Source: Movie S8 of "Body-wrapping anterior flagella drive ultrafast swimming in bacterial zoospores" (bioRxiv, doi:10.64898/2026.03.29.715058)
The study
The authors film zoospores of the soil bacterium Actinoplanes missouriensis, small spherical flagellated cells (about 1 µm) released from sporangia in water, and study how they swim.

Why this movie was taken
To compare the swimming paths of wild-type zoospores (left, "WT") with those of a mutant lacking two predicted chemotaxis gene clusters, che-1 and che-2 (right, "Δche clusters", Δche1–2 in the text). The suspension was diluted, 500-fold in 25 mM NH4HCO3 according to the text; the matching figure gives 24°C. Dark-field microscopy, no fluorescent marker: cells appear as bright spots on black. A title card reads "Original"; the movie contains the original recording and then a version with tracked trajectories drawn as coloured lines. The meaning of the line colours is not stated for this movie. A clock is printed in each panel and reads 10.00 in the last frame (unit not printed, probably seconds); the frame interval is not stated. Scale bars 200 µm.

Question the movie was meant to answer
How do the swimming paths of zoospores with and without these chemotaxis gene clusters compare in dilute suspension?

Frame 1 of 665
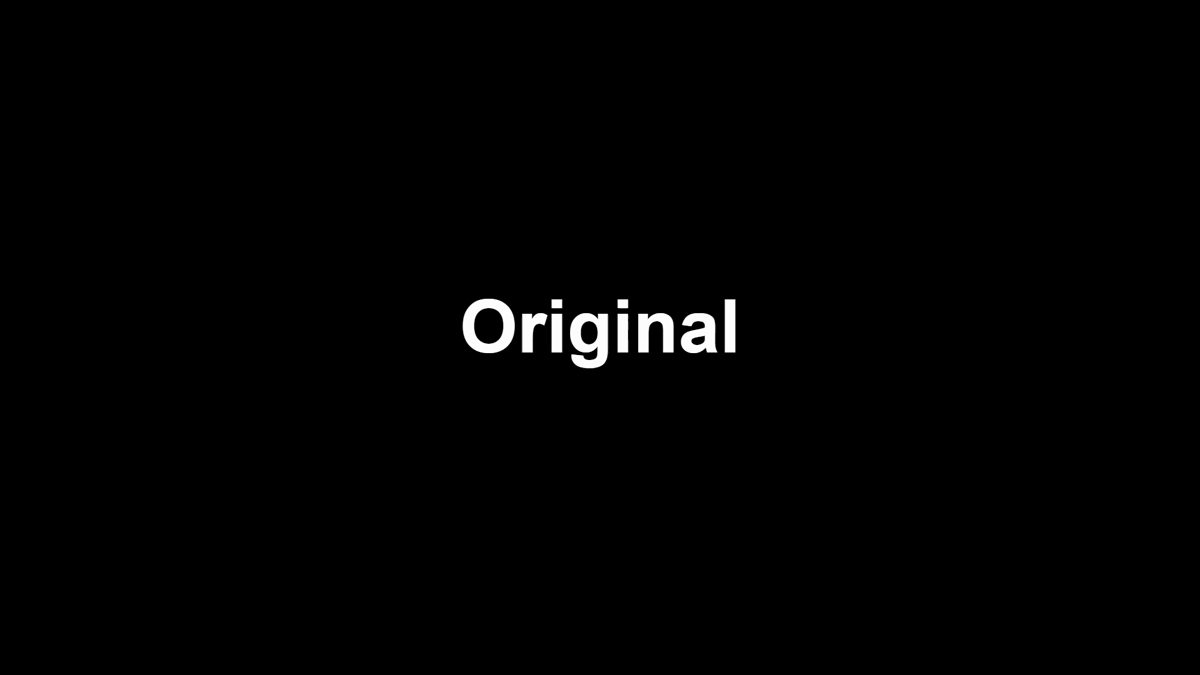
Zoospores of *Actinoplanes missouriensis* are the dispersal cells of a soil actinomycete that otherwise grows as fixed filaments. When water reaches its sporangia, they open and release spherical cells about 1 µm across, which swim with rotary flagellar motors until they settle and germinate. In well-studied bacteria, chemoreceptors control the kinase CheA, which phosphorylates CheY; CheY-P then binds the motor and changes its direction or speed, so turning depends on what the cell senses. The che-1 and che-2 clusters are predicted to encode such a pathway, but how it acts on this motor cannot be assumed from *E. coli*.

The experiment compares wild-type zoospores with cells lacking both clusters. If Che signalling sets turning, the mutant's paths should differ in how often or how sharply they bend; if it is needed only for responding to gradients, paths in uniform buffer could look alike. Neither outcome should abolish swimming if the flagella and their energy supply are intact. The 500-fold dilution probably limits encounters and shared chemical cues, leaving mostly each cell's own behaviour.

No zoospore is visible yet, because this frame is only the title card for the untracked recording, so it says nothing about either strain's motility.

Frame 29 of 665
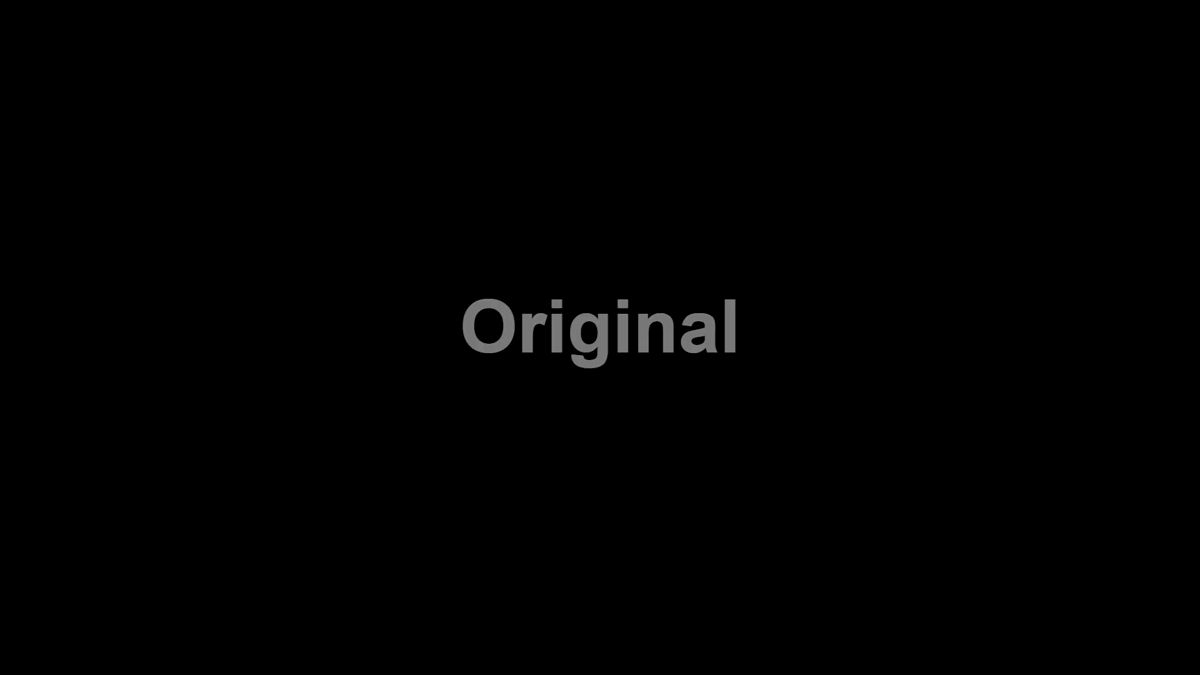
No zoospore of either strain has come into view, since the title card is only fading out ahead of the recording; this interval therefore carries no evidence about swimming, and the dimming is an editing transition rather than any change in light scattered by cells.

When cells appear, two properties will need separate reading in each strain. Speed mainly reports how fast the flagellar motors turn and how well they are energised, which the Che proteins are not expected to supply. Path shape reports how often a cell reorients, and that is where loss of che-1 and che-2 could show. Even without Che control, a cell about 1 µm across should not hold a perfectly straight course, because rotational diffusion turns so small a sphere within about a second, and swimming near a glass surface can bend paths further. Curvature alone will therefore not prove active steering.

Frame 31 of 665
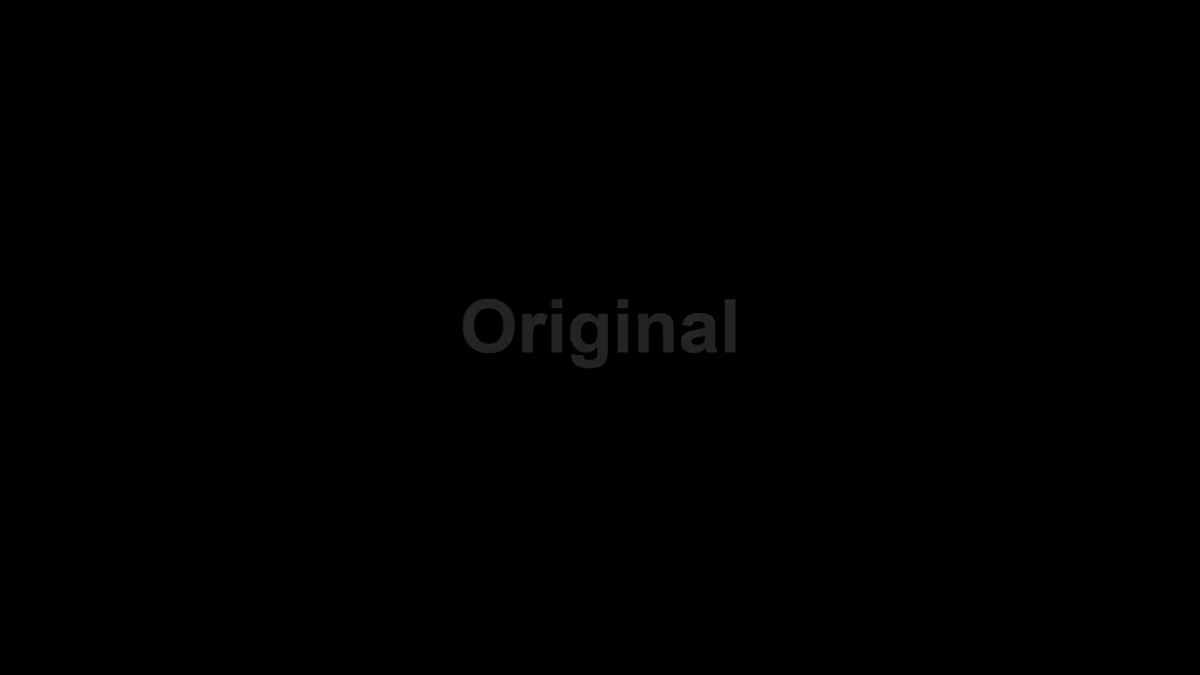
Neither strain's zoospores can be followed yet: the title card has almost gone and no cell is visible in either field. The interval says nothing about motility in the wild type or the mutant.

When the zoospores do appear, dark-field will show light scattered by each cell body, while the flagella, only about 20 nm thick in bacteria generally, will probably stay invisible at this low magnification. Motor behaviour will therefore have to be inferred from how the body travels. A sharp turn could come from a motor reversing, pausing or changing speed, and the path alone may not separate these. A spot that fades may be a cell swimming out of focus, not one that has stopped.

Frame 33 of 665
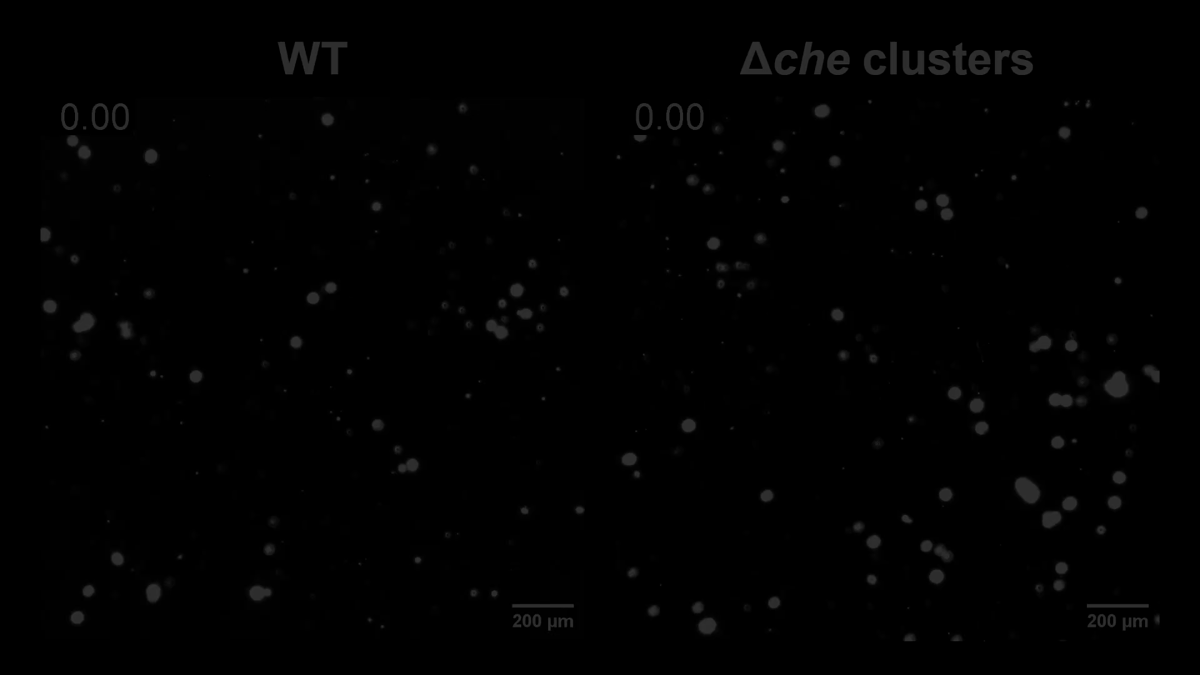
Both strains now show suspended particles at the start of the recording (clock 0.00), but a single time point cannot tell swimmers from cells that are drifting or stuck. The finest points are the best candidates for zoospores near focus. The hollow rings and hazy discs are probably cells above or below the focal plane, which would mean that both suspensions extend through some depth and that a swimmer can change appearance by moving up or down.

The largest bright spots span tens of micrometres on the scale bar, far more than a 1 µm zoospore. Defocus and glare enlarge them, though some could be clumps, unopened sporangia or debris. The mutant field holds more of these, including a few irregular masses, but one field cannot show that losing the *che* clusters promotes clumping or impairs release. Any effect on turning must wait for the paths.

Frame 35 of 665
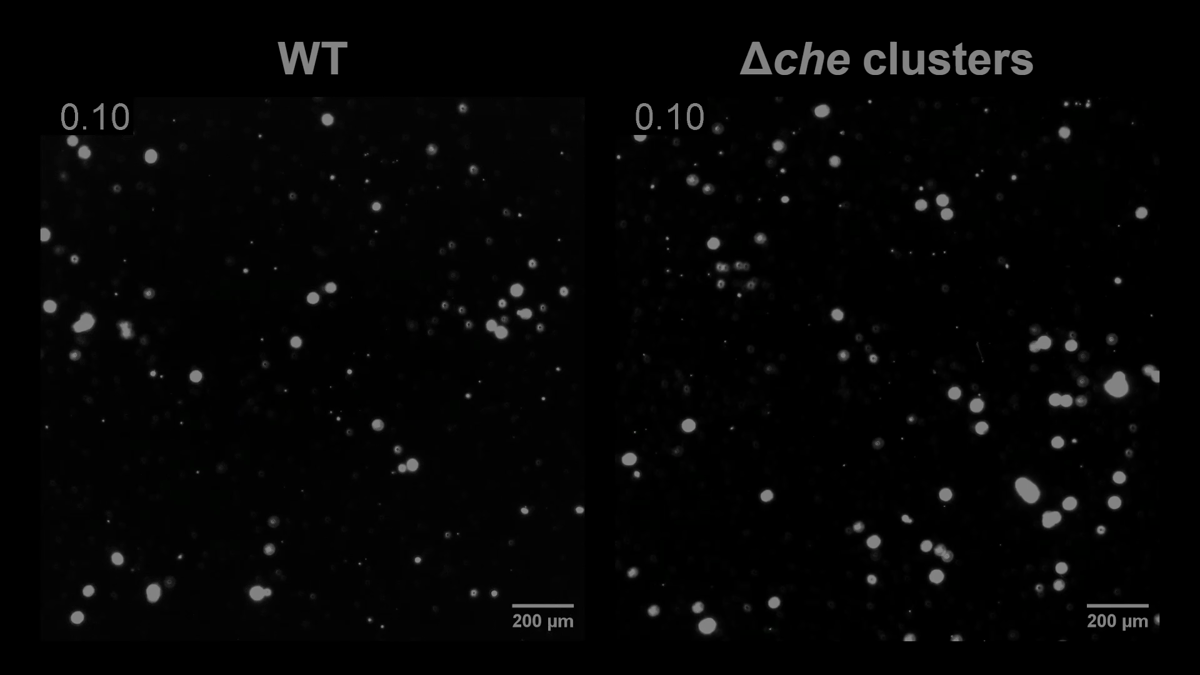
Zoospores lacking the *che* clusters are already swimming in the first 0.10 on the clock. About ten fine points in the mutant field shift by roughly 6–16 µm in different directions, or about 60–160 µm per second if the clock is in seconds. Brownian motion would carry a 1 µm sphere only about 0.3 µm in that time, and the large bright bodies, the irregular masses and many other fine points do not move, so neither diffusion nor a drift of the whole field explains it. Rotating flagella therefore do not need *che-1* and *che-2* to drive the cell.

In the wild type, one cell near the centre of the field moves about 10 µm, and a few others perhaps 3–4 µm, close to what can be resolved here. More points and rings become discernible in both strains because the recording is still fading in, so they do not represent newly released cells. A thin, stationary filament in the mutant field is probably a hyphal fragment or fibre; it is too long to be a zoospore. The steps are too short to show turning.

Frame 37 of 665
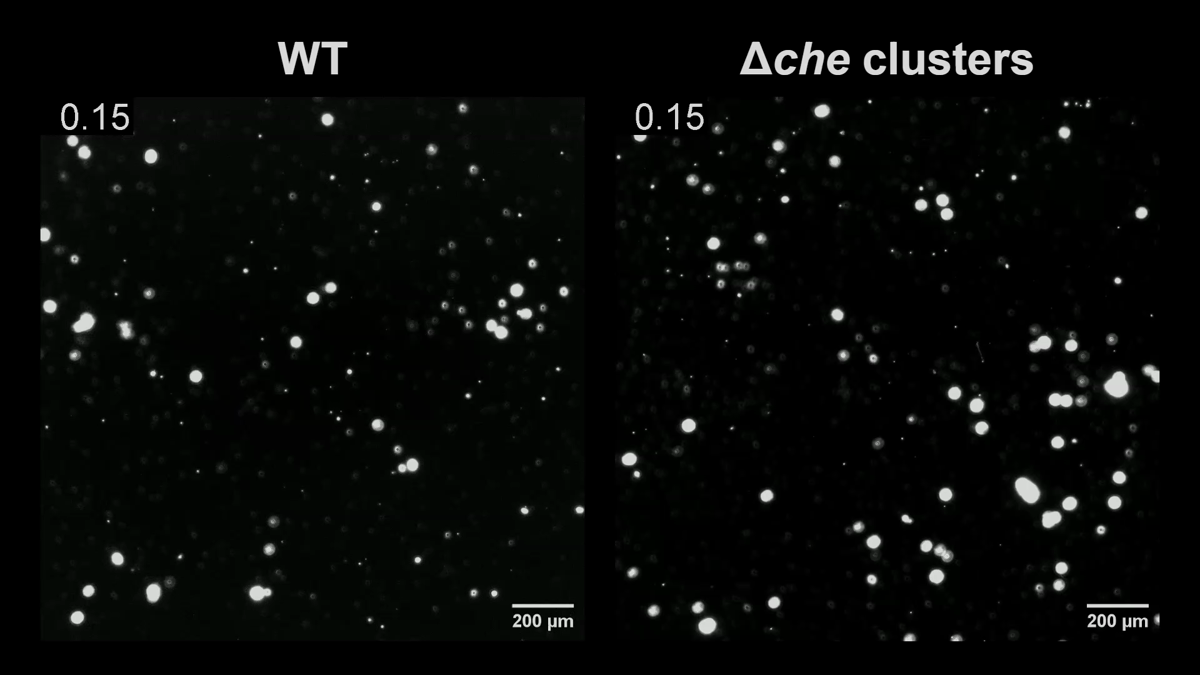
Zoospores of the mutant keep swimming: in 0.05 on the clock, about eleven fine points each advance another 3–7 µm. If the clock is in seconds, these steps average about 100 µm per second, whereas Brownian motion of a 1 µm sphere would give only about 0.2 µm. One wild-type cell near the centre also moves about 6 µm and another about 3 µm, while most other wild-type points shift by 1 µm or less. Over one such short step, a slow swimmer, a drifting cell and an attached cell still look alike. Over the full 10 s they should separate, because diffusion alone would carry a free cell only several micrometres.

In the mutant, the clumped bodies and the thin filament keep their places, so the moving cells swim among attached or passive material. The extra faint rings and points in both strains come from the fade-in, not from cells being released or rising into focus.

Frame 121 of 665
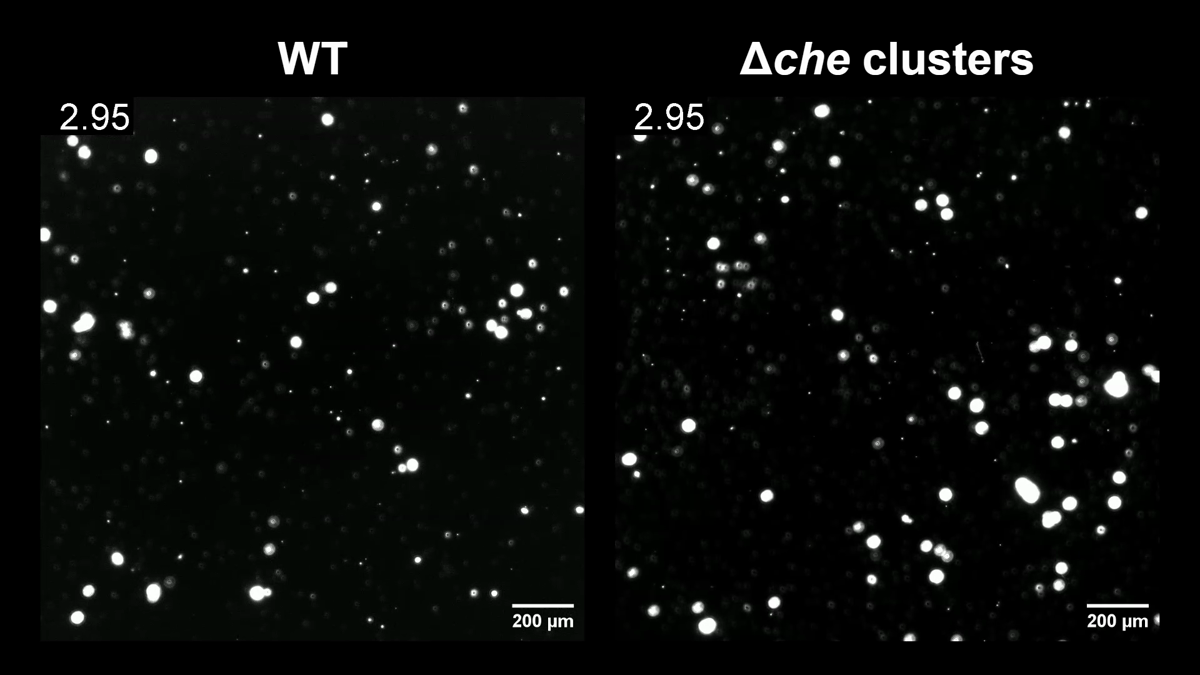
About a dozen or more zoospores lacking the *che* clusters swim long paths through settled material. Between clock 0.15 and 2.95, mutant cells followed through the interval cover about 170–290 µm each, or 60–105 µm per second if the clock is in seconds, and they head in different directions. Brownian motion would carry a 1 µm sphere only about 2 µm, so flagella drive this movement and do not need *che-1* and *che-2*. Beside the short row of specks in the upper part of the mutant field, one swimmer passes, loops back and leaves the row itself unchanged. Turning therefore also survives without the clusters.

Fewer wild-type cells travel far. One near the centre follows an S of about 200 µm, at roughly 75 µm per second, ending less than half that distance from its start. Two others on the left average a little under 40 µm per second, and a few move at only 15–20.

The large bodies, clumps and hollow rings hold position and focus. I earlier called the rings probable cells at other depths; at least they are not active swimmers, and could be attached cells or dirt.

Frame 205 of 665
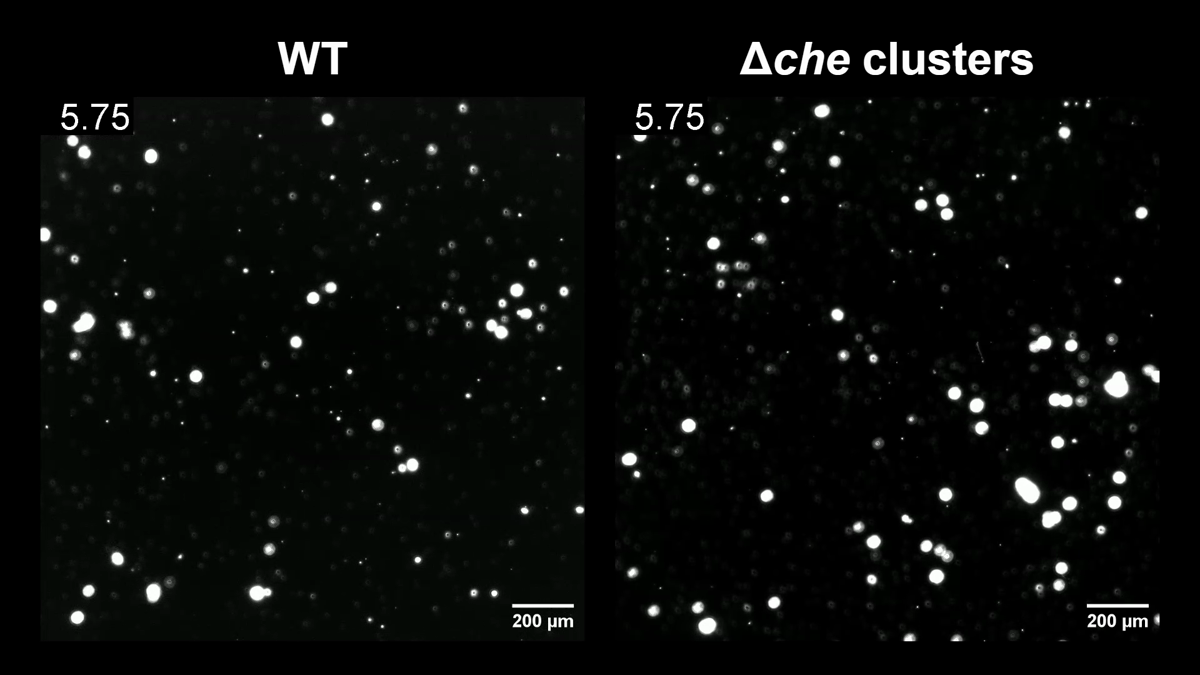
Mutant zoospores go on swimming fast, and wild-type cells differ widely among themselves. Between clock 2.95 and 5.75, several mutant cells cover 270–340 µm each, about 100–120 µm per second if the clock is in seconds, and one of these bends round into a U-turn. Two others slow down and curl tightly. By 3.40 a swimmer passes between the fixed points of the short row in the upper mutant field, which makes the row look as if it gains a member before the cell swims on.

The central wild-type cell turns and then runs fairly straight for about 100 µm. Another fast wild-type cell, at roughly 80–85 µm per second, crosses the field's lower edge for a short time, so wild-type motors can reach mutant-like speeds. The other moving wild-type cells average only about 15–35 µm per second and stay within tens of micrometres.

Most objects in both strains hold position. Some could be zoospores stuck to the glass; in other work, *A. missouriensis* zoospores carry type IV pili that help them adhere to surfaces. Attached and merely passive cells look alike here.

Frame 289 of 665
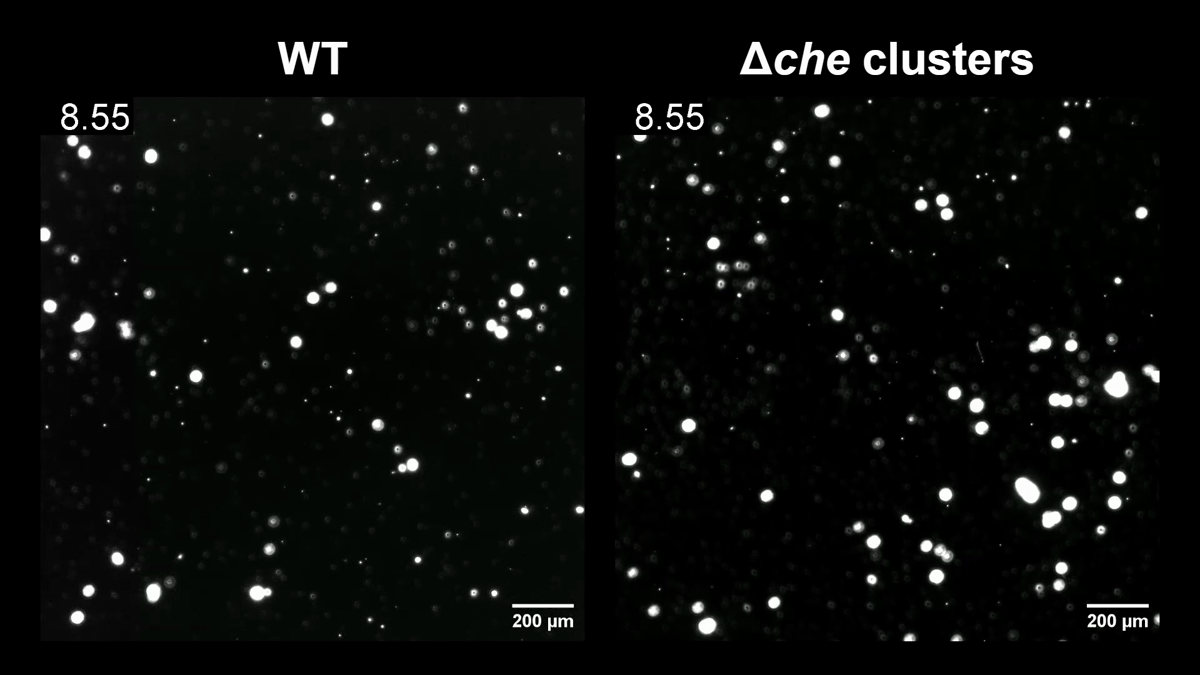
Zoospores of both strains swim independently, and the mutants cover ground much faster. Between clock 5.75 and 8.55, a wild-type cell in the left half of the field advances about 95 µm with gentle bends, averaging close to 40 µm per second along its path if the clock is in seconds. The central one makes about 135 µm of net progress on a wavy course. A slower point lower down moves the opposite way, which argues against uniform flow and supports separate flagellar propulsion.

In the mutant, four cells in the left and middle of the field swim about 270–330 µm each, roughly 95–120 µm per second, and two of them pass in opposite directions. One makes a closed loop, and another turns nearly at right angles.

The straighter runs hold their course longer than rotational diffusion of a bare 1 µm sphere would allow. My earlier estimate of random turning within about a second probably ignored the flagella, whose drag can steady a swimmer; guidance along the glass is another possibility. Since cells without these Che proteins also run straight, straightness does not depend on them.

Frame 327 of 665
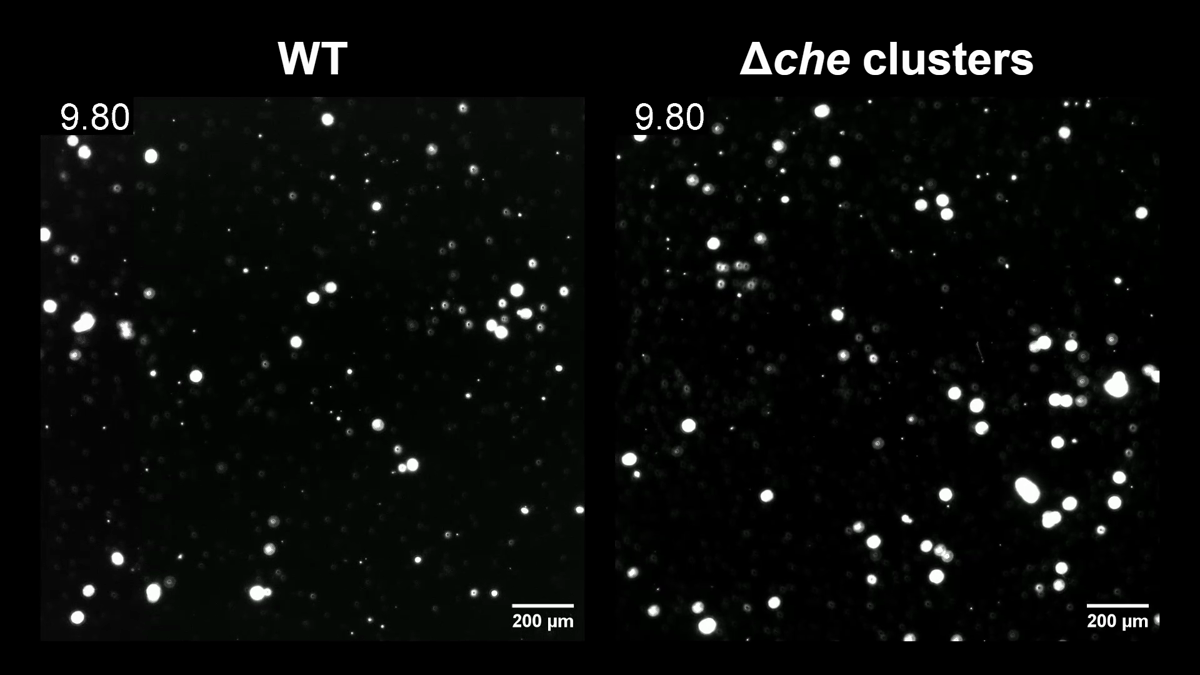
Zoospores of both strains keep swimming as the untracked recording nears its end, and the speed gap persists. Between clock 8.55 and 9.80, about ten mutant cells move in different directions at roughly 60–125 µm per second if the clock is in seconds, and one of them doubles back through a narrow loop near the field's edge. Four wild-type cells are clearly swimming: one left of centre shifts by roughly 45 µm and one in the lower left by about 30 µm, at 30–40 µm per second, a third moves along the lower edge at a similar speed, and the central one coils with little net progress. The differing headings fit independent flagellar propulsion better than flow.

Nearly everything else remains fixed. In other work, zoospores stop swimming and germinate where conditions suit growth (PMC10733313), so some stationary cells may have stopped or attached, but others may never have swum. Two properties now look different between the strains, speed along the path and distance covered. Whether the turning itself differs needs whole paths, since a slow cell that turns as often per second will turn more often per distance.

